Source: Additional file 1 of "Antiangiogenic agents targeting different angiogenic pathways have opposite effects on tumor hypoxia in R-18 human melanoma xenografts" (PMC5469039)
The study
The authors grow R-18 human melanoma xenografts (cells transfected with GFP) in dorsal skin-fold window chambers in female BALB/c nu/nu mice. They compare two antiangiogenic drugs, properdistatin and sunitinib, with vehicle, looking at vessel morphology, vessel function and tumor hypoxia.

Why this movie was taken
It is the example recording for the measurement of vascular function, from one representative untreated (vehicle) tumor in an anesthetised mouse. A bolus of 155 kDa dextran labeled with tetramethylrhodamine isothiocyanate was injected into the lateral tail vein; brightness reports this fluorescent dextran in the blood. Single greyscale panel, inverted fluorescence microscope with ×2 objective and black-and-white camera. The solid black line outlines the tumor area. One frame every 44.8 ms (22.3 frames per second), 6.0 s in total; pixel size 7.5 µm; scale bar (white) 1 mm. No clock is printed, and the time of the first frame relative to injection is not stated.

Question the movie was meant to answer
When and where does the labeled dextran appear in the vessels in and around the tumor, and how does its timing differ between places?

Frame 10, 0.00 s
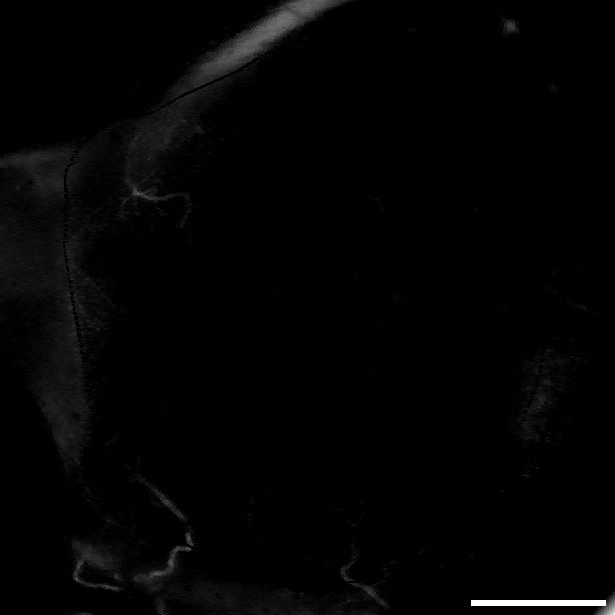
The system is a living melanoma xenograft and the host skin circulation that feeds it. Tumors in this kind of window typically draw blood from host arterioles at their margin, pass it through an irregular, often tortuous capillary network, and drain it through venules. At 155 kDa the dextran is too large to leave vessels appreciably within seconds, so it acts as a plasma tracer. Its arrival time at each point reports the path length and flow speed from the supplying artery, and a vessel that never fills is probably not perfused at that time.

The bolus has just reached the tumor. In the recording's opening frames, about 0.3–0.4 s before this one, these vessels are still dark, so their signal is fresh arrival rather than older dye. A broad, blurred band along the border and the root of a short branched vessel just inside it light up first, about 0.3 s ago; winding trunks at another margin follow, one forking toward the interior. The band rises from nothing like a vessel, so it is probably a large feeding artery lying out of focus, and the trunks are probably feeding arterioles. Most of the interior remains at the black floor of the display, so its capillaries and veins are still essentially unlabeled rather than shown to be absent.

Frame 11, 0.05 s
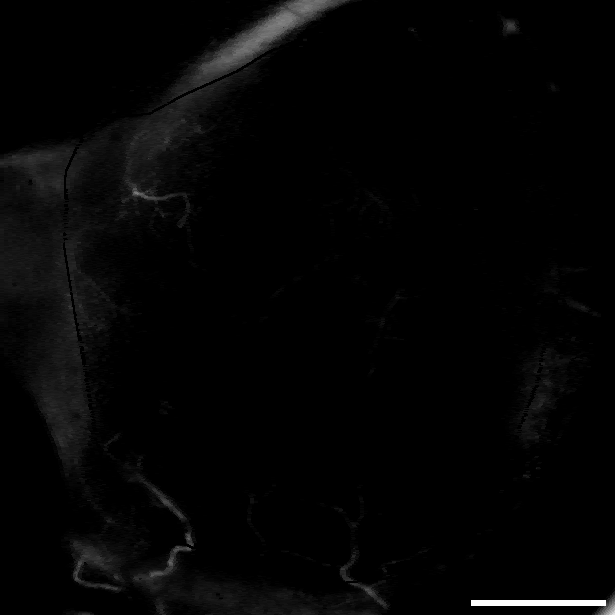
The tumor's supply vessels are carrying dextran inward, so the bolus is passing from feeding trunks into finer branches. In the arteriole just inside the margin, side twigs sharpen, and one thin branch becomes traceable roughly 0.2 mm farther into the dark interior. The forked trunk at the opposite margin labels more of its daughter branches, and the far tip of its neighbor also extends. This trunk-to-twig order supports the arteriolar reading.

Short segments also emerge in the tumor center, with no labeled path to the margin. They are probably fed by deeper or still undetected vessels, so central arrival need not lag the whole periphery. The advance implies millimeters per second at most roughly, since rising dextran also lifts faint, already-labeled branches above the display floor. The blurred border band gains about a fifth in signal in this single step, as a feeding artery on the rising edge of the bolus would. No draining veins can yet be identified.

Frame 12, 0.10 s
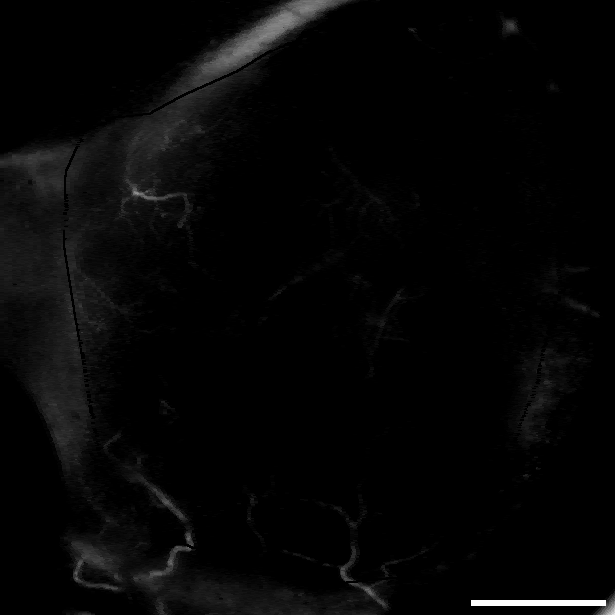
Dextran is now reaching more of the tumor's fine vessels, and the center is filling alongside the margin. The central branches that were barely detectable are stronger and more continuous: an oblique vessel with side twigs and a second, blurred segment below it now form longer paths. Their soft outlines fit vessels lying deeper in the tissue, which would explain why no feeding route from the margin is seen, though these could also be fed by an artery entering from below.

The supply is still on the steep rising edge of the bolus. The marginal arteriole's trunk gains about a fifth in signal while its daughter twigs lengthen and the thin branch reaches about 0.1 mm farther inward, with faint new spots beyond it. The host trunk feeding the fork gains over a third, and its daughters become more continuous, while the border band climbs more slowly. Branches therefore fill outward as plasma concentration rises behind them, so part of each apparent advance is faint label growing strong enough to see. Most of the capillary bed remains unlabeled, and no vessel can yet be called draining.

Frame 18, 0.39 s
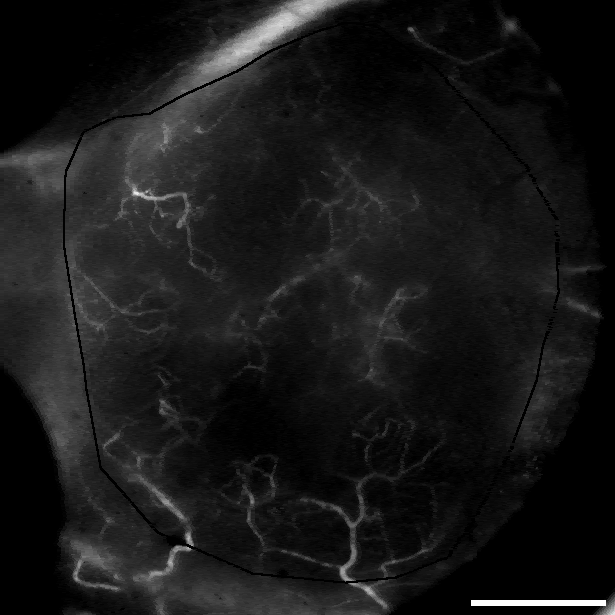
The bolus is moving from the supply arterioles into their terminal branches, and several arterial trees now perfuse separate territories almost in parallel. The forked trunk at the tumor margin feeds successively finer daughters that curl into tufts and loops; its labeled tips advance about 0.5 mm in 0.2 s, an apparent front of a few mm/s. The thin branch of the inner arteriole lengthens early, then mainly brightens, probably because flow slows as it divides into capillaries too fine to resolve. Another marginal vessel fans inward, and the central vessels branch further, so the center is not simply filled last.

A diffuse haze also rises through much of the tumor, probably dextran in deeper or unresolved capillaries; leakage this fast is unlikely. The blurred border band and the forked trunk are still climbing steeply, so arterial input has not peaked. Some interior regions still lack resolved vessels, indicating later filling, depth or poor perfusion. No vessel yet shows clear convergent, late venous filling.

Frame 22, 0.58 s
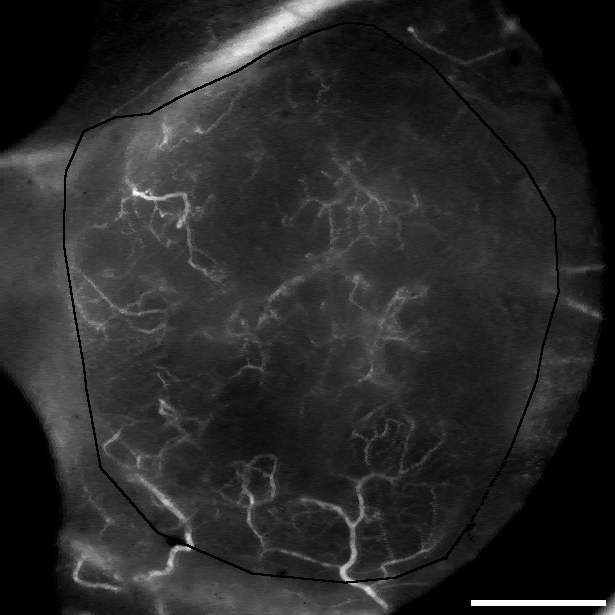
The tumor is shifting from arterial filling toward capillary filling: dextran now spreads into many fine branches while the larger arterioles keep almost the same extent. In the tuft fed by the forked trunk, thin vessels fill in within and around the existing loops instead of the tips pushing on. The central trees likewise gain short side twigs, and a small branching vessel near an opposite margin becomes clearer. This slowing of the visible front fits blood dividing into many narrow, winding paths, where total cross-section rises and velocity probably drops.

Diffuse signal climbs steadily across the tumor, including the lateral region with few resolved vessels. That region may therefore receive plasma through deep or unresolvable capillaries, although scattered light from neighboring vessels could contribute. A patch between the central vessels and the marginal trees stays darkest, so it is filling late, weakly or not at all. No convergent venous filling is evident, so arterial-to-venous transit is apparently not yet complete in the visible vessels.

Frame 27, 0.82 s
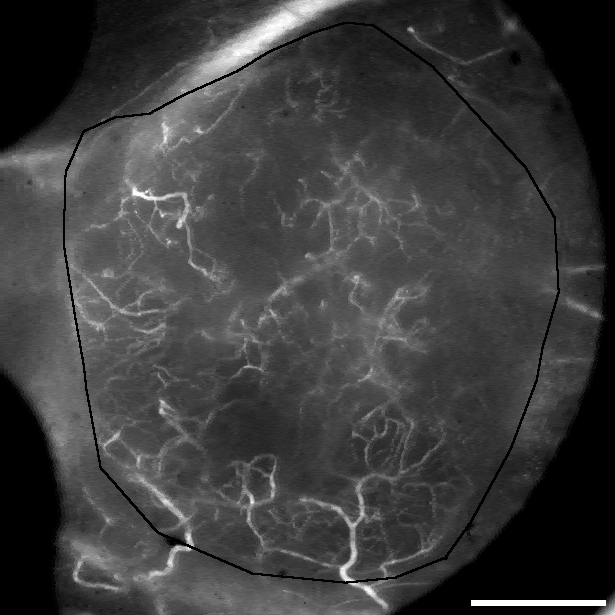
The tumor's capillary bed is now filling in most territories at once, while the supplying arterioles no longer extend but keep gaining dextran: signal in the forked trunk and the inner arteriole rises by roughly 40% and 25%. Arterial input has therefore not yet peaked. Within the tuft fed by the forked trunk, thin vessels become traceable alongside the older loops, some running back toward the trunk. These could be more arterial branches or the first return limbs, since flow direction is not resolved. The marginal fan gains several roughly parallel fine branches, and short twigs appear near the opposite margin and around the central trees. Dextran is thus probably dividing among many slow, narrow paths, with little further advance along the main branches.

Diffuse signal keeps rising gradually, fitting plasma filling unresolved capillaries. In the lateral region faint fine vessels begin to emerge, favoring late or deep perfusion there over scattered light alone. The dark patch between central and marginal trees brightens slightly and gains a thin vessel entering from its edge, but still lags. No convergent vein is clearly filling, so transit through the visible bed outlasts these 0.8 s.

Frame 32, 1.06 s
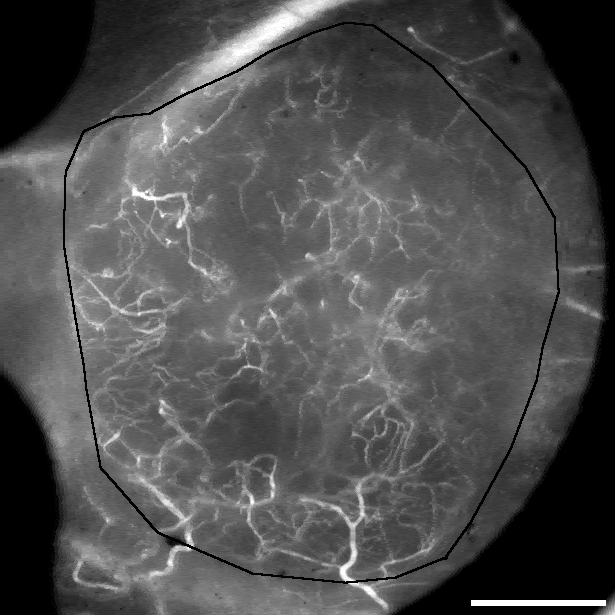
The tumor's microvessels keep filling, and the fine networks of neighboring arterial territories now begin to approach one another. Between the central trees and the marginal fan, thin winding vessels emerge and lengthen gradually across tissue that had few traceable paths. The fan itself gains more fine, nearly parallel limbs, and a small looped tuft near another margin becomes more complete. The main arterioles keep their extent while their signal still climbs, so dextran is probably being distributed through slow, high-resistance capillary paths rather than arriving by new large feeders.

The first hint of collection also appears: a broad, soft vessel begins to show near the margin between the forked trunk and its neighbor, where several fine vessels meet. Its width and late start suggest a venule, though it could still be a deeper artery. In the lateral region, faint vessels sharpen at the edges of the central trees and the forked trunk's tuft, but most of it still shows only rising haze. This supports late perfusion from adjacent territories, with deep capillaries also possible. In the dark patch, the vessel that entered from one edge reaches farther across the upper part, while the rest stays almost vessel-free, so the patch is filling late or poorly.

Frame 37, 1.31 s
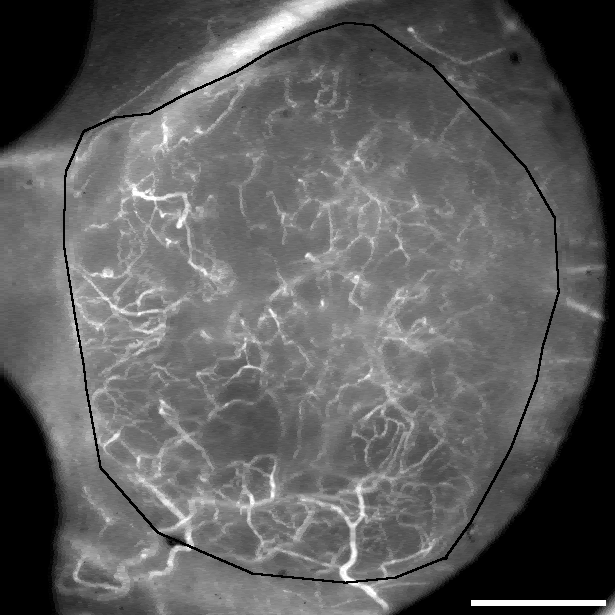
The capillary bed is now filling into a joined mesh, and the lateral territory that lagged is clearly perfused. Thin, winding vessels there link into open loops beyond the forked trunk's tuft and the central trees, reaching toward the tumor margin. They emerge gradually and almost in place rather than as a sharp front, which fits a bolus already spread out by many paths of different length and speed. This favors late perfusion there over scattered light alone, although haze still hides the outermost strip.

Near the margin, the broader, softer vessel between the forked trunk and the neighboring trunk becomes continuous and starts to gain side branches. It rises about 1 s after these arteries did, while signal in the border band and the neighboring trunk has leveled off, so the arterial peak is passing as this vessel fills. A collecting venule is now more likely than a deeper artery, although flow direction is not resolved. In the dark patch, the thin vessel now crosses the whole upper part, having lengthened by only about 0.2 mm in some 0.5 s, far slower than the arteriolar fronts. The remainder is still nearly vessel-free, so the patch is being perfused late and weakly rather than being wholly avascular.

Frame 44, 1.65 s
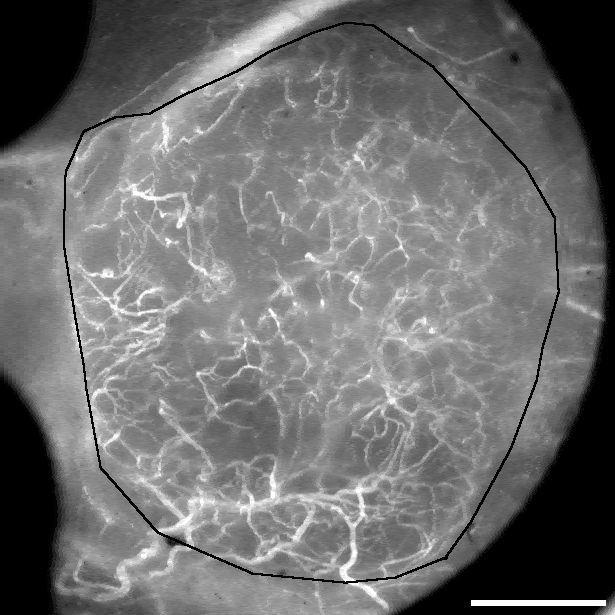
The tumor is now draining: dextran that has crossed the capillary bed is collecting into veins at the margin while slower territories are still filling. The broad vessel between the forked trunk and its neighbor strengthens steadily into a continuous, wide channel joined by several tributaries. It continues through the border into a wide, winding vessel outside the tumor, beside the narrower, earlier-labeled artery, which has already begun to dim. Late filling, convergence and this artery–vein pairing strongly support a collecting venule, although flow direction is inferred; in other R-18 tumors, too, the venules were the last and widest vessels to fill (PMC8426228). The vein's signal rises about 1.0–1.3 s after that of the adjoining arteries, so this is roughly the fastest visible arterial-to-venous passage here.

The lateral territory lags: its fine vessels brighten gradually and link into longer, mesh-like paths toward the margin, with no comparable collecting vein there yet. In the dark patch, a second thin branch now enters the middle below the first, so slow filling has reached its center, while the rest still lacks resolved vessels.

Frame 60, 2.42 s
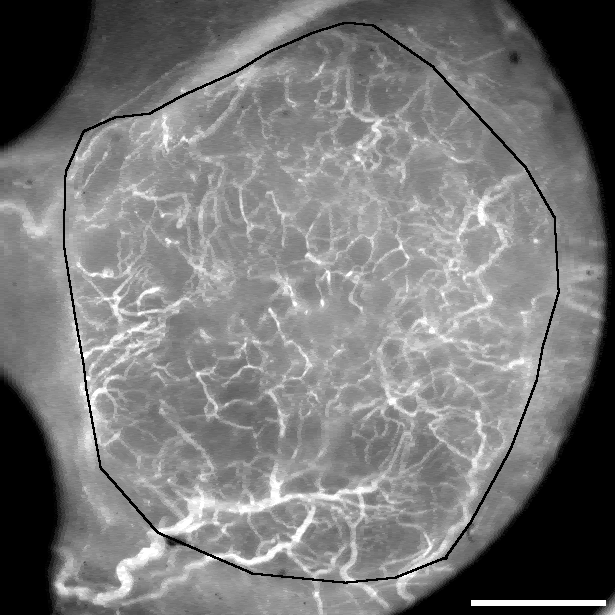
The tumor has passed from mainly filling to mainly draining: the bolus tail is clearing the supply arterioles while its bulk moves into veins. The forked trunk, its tuft and the inner marginal arteriole dim as the main collecting vein and a neighboring tributary brighten and widen in label. This opposite change argues against a general brightness shift and supports the artery and vein assignments.

The lateral territory now gains its own outflow. From about 1.8–2.0 s, its mesh converges on wide, winding vessels that strengthen toward the lateral margin, roughly 0.5–1 s after the first vein. Another collecting vessel appears near the looped marginal tuft, and a winding vessel lights up outside the margin near the fan. Drainage is thus split among several exits, with delays probably set by path length and resistance.

In the dark patch, the middle branch joins a small loop that fills on the side facing the forked trunk, and a rim vessel strengthens toward the main vein. Blood therefore does perfuse much of the patch, only late; a pocket about 0.3 mm across nearer the neighboring trunk still lacks resolved vessels.

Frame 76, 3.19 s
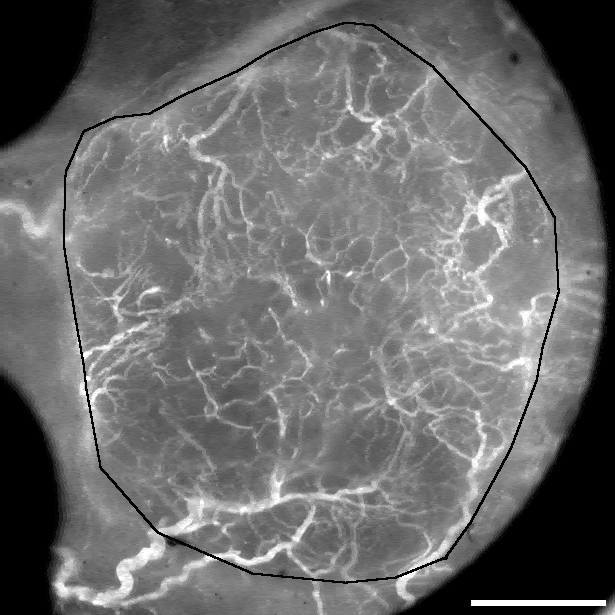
The tumor is washing out from its supply side while its slowest territories reach their veins. Across the lower interior, fine vessels and diffuse signal fade gradually as the main collecting vein stays strongly labeled. Such quick loss of haze argues that much of it was dextran in unresolved capillaries, since leaked 155 kDa dextran would linger.

Near the inner marginal arteriole, which keeps dimming, a broad winding vein fills strongly and is continuous by about 2.7–2.8 s, over 1 s after the first vein. Several nearly parallel, narrower vessels converge on it, and it runs out to the margin. The looped tuft's collecting vessel and the lateral veins also strengthen and become traceable to the border, so each territory drains through its own outlet on its own schedule, probably reflecting path length and resistance.

In the dark patch, the thin vessels that filled late remain labeled as the haze falls, which makes them easier to trace. The pocket between them and the neighboring trunk dims again without showing vessels, so there simple late filling now looks less likely than sparse or poor perfusion.

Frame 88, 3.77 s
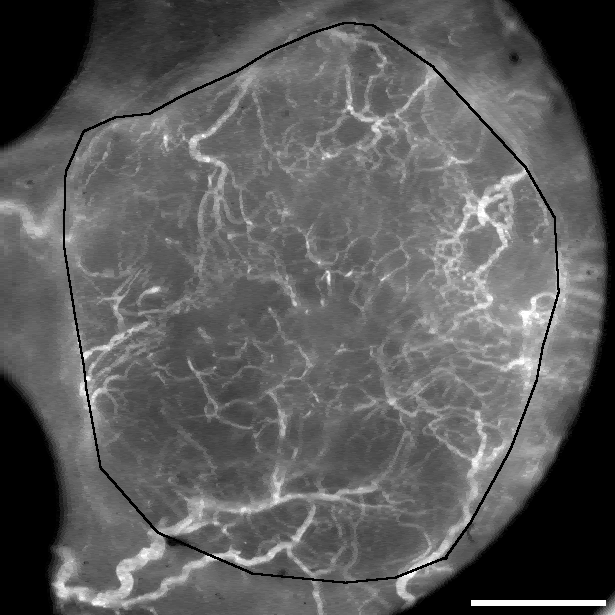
The tumor is in gradual washout, and the clearing now extends from the arterioles and capillaries into the earliest vein. Diffuse signal and fine vessels fade steadily through the lower and lateral-lower interior, and the first collecting vein also weakens slightly inside the tumor, probably as its quickest capillary paths deliver progressively more dilute plasma. The broad winding vein near the inner marginal arteriole and the outlets on the lateral margin hold their signal. A small looped vessel at that margin even gains contrast. This mismatch argues against general dimming alone and fits drainage on separate schedules.

Outside the lateral margin, two host vessels emerge late. A faint winding one farther up the rim shows no visible link to the tumor. The other begins beside the small looped vessel and fills along the border away from it, so it may be a host venule taking outflow from that part of the tumor, although host tissue could feed it as well.

Much of the capillary mesh remains traceable, so slow paths still hold dextran and transit times are widely spread; recirculating tracer could also contribute. In the dark patch the late thin vessels also persist, while the empty pocket beside them still shows none.

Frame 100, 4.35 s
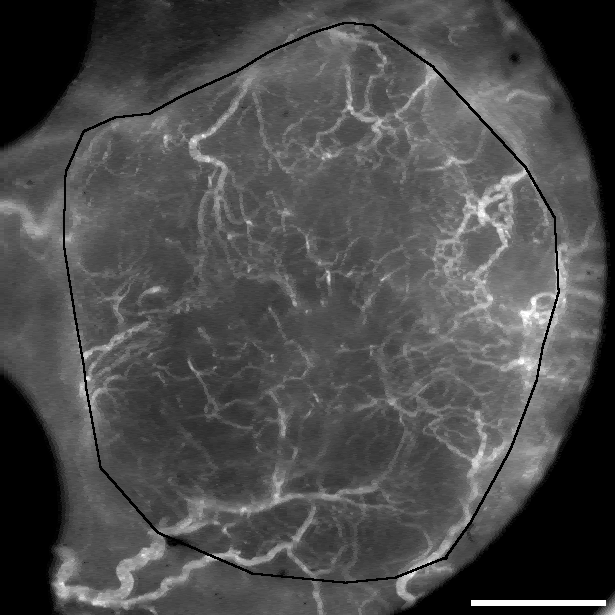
The tumor's washout now reaches its later territories: dextran is clearing from the lateral mesh and beginning to decline in the veins that drain it. The fine vessels and haze there fade gradually over about 0.6 s, and the wide lateral vein loses some signal while staying continuous. The first collecting vein also keeps weakening, as expected when the capillaries upstream deliver increasingly dilute plasma. The small looped vessel at the lateral margin stays strongly labeled, so its supply or outflow is probably slower.

Just outside that margin, by contrast, the host vessel on the border keeps filling away from the tumor: label beside the loop is already strong, and it now extends around the vessel's bend and weakly into the limb that runs out to the rim. This ordered advance argues against uniform dimming and indicates flow away from the loop's side. Tumor outflow into a host venule is therefore the likelier reading, though a host tributary could join there. The separate winding vessel farther up the rim also becomes clearer, with no visible link to the tumor.

Many thin tumor vessels remain traceable, including those in the dark patch, so washout is incomplete; slow transit and recirculating dextran could both maintain them. The patch's empty pocket still shows no clear filling.

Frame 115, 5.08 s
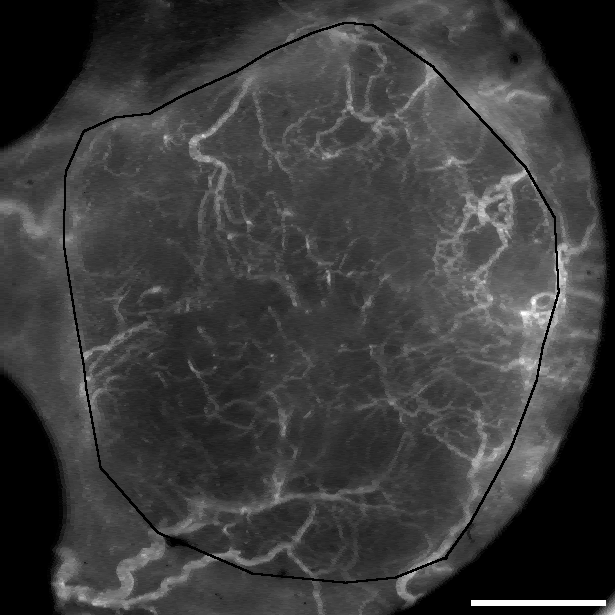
The tumor is now washing out in every territory, including those that drained late. Signal falls smoothly over about 0.7 s in the fine mesh, the haze, the lateral vein and the broad winding vein near the inner marginal arteriole, with no new tumor outlet appearing. The feeding arterioles show no renewed brightening, so a distinct recirculation peak is not evident, although diluted returning dextran could still sustain a low residual signal.

As the thinnest branches fade, short central segments and the looped vessel at the lateral margin stand out. They probably hold dextran in slow-flowing paths, though wider or shallower vessels would also keep more contrast.

Just outside the lateral margin, the border host vessel fills farther along its limb toward the rim while the tumor dims. Its label has covered about 0.5 mm in roughly 1 s, an apparent speed near 0.5 mm/s, several times slower than the arteriolar fronts at the start. The outward order from beside the tumor's marginal loop supports slow venous drainage into host skin, though a host tributary could join unseen. The dark patch's late thin vessels fade with the rest, and its empty pocket still shows no filling, which there favors poor perfusion over delay.

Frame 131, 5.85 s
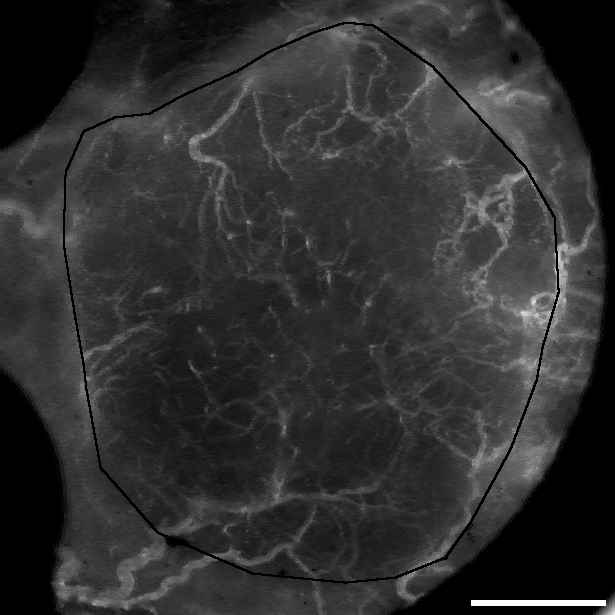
The tumor is still washing out late in the first pass, with the tail of the bolus leaving capillaries and veins together. Over about 0.8 s the fine mesh, the haze and the lateral vein fade smoothly. The broad winding vein and the first collecting vein stay continuous but dimmer, so no outlet shuts or newly opens. The small looped vessel at the lateral margin and scattered central segments still outlast their neighbors, which favors slow flow there, though wide or shallow vessels would also persist.

Host vessels just outside the tumor stand out increasingly from fading surroundings. The border vessel beside the loop gains contrast along its outer limb and farther around the rim, continuing the outward order of filling, and the winding vessel farther up the rim also strengthens. Faint thin ones emerge near the opposite upper margin. These are probably slow host venules, the first likely receiving tumor outflow. A thin vessel beside the broad winding vein also gains slightly, too little to establish recirculation.

The dark patch's thin interior vessels are now faint, and its remaining pocket, about 0.3 mm across, never shows resolved filling. Poor perfusion is likely there, but vessels too deep or fine to resolve remain possible.

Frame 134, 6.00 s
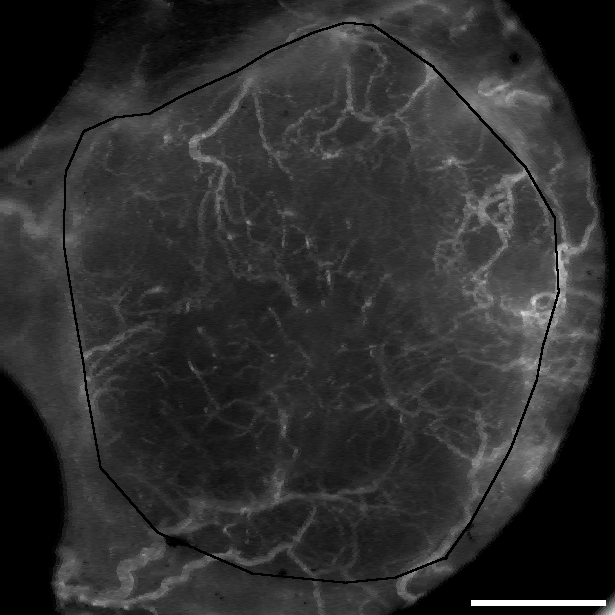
The tumor keeps washing out through the last 0.15 s, slowly and without any change of pattern. Signal over the tumor falls by about 3–4%, well above the flicker between frames, while the fine mesh, the broad winding vein, the first collecting vein and the lateral loop keep their extent and much of their contrast.

That small, smooth loss fits a washout tail. At the start, a similar interval was enough for dextran to lengthen visibly along arteriolar twigs. By now the bolus has been spread out by many paths of different length and resistance, so plasma concentration changes only gradually. Host vessels beyond the lateral margin hold their contrast, and this interval is too short to show whether their slow filling continues.

Clearance is incomplete when recording stops. Slow capillary transit probably retains some dextran, and returning tracer may contribute because blood recirculates, although the feeding arterioles show no second rise. The empty pocket of the dark patch still shows no resolved filling.

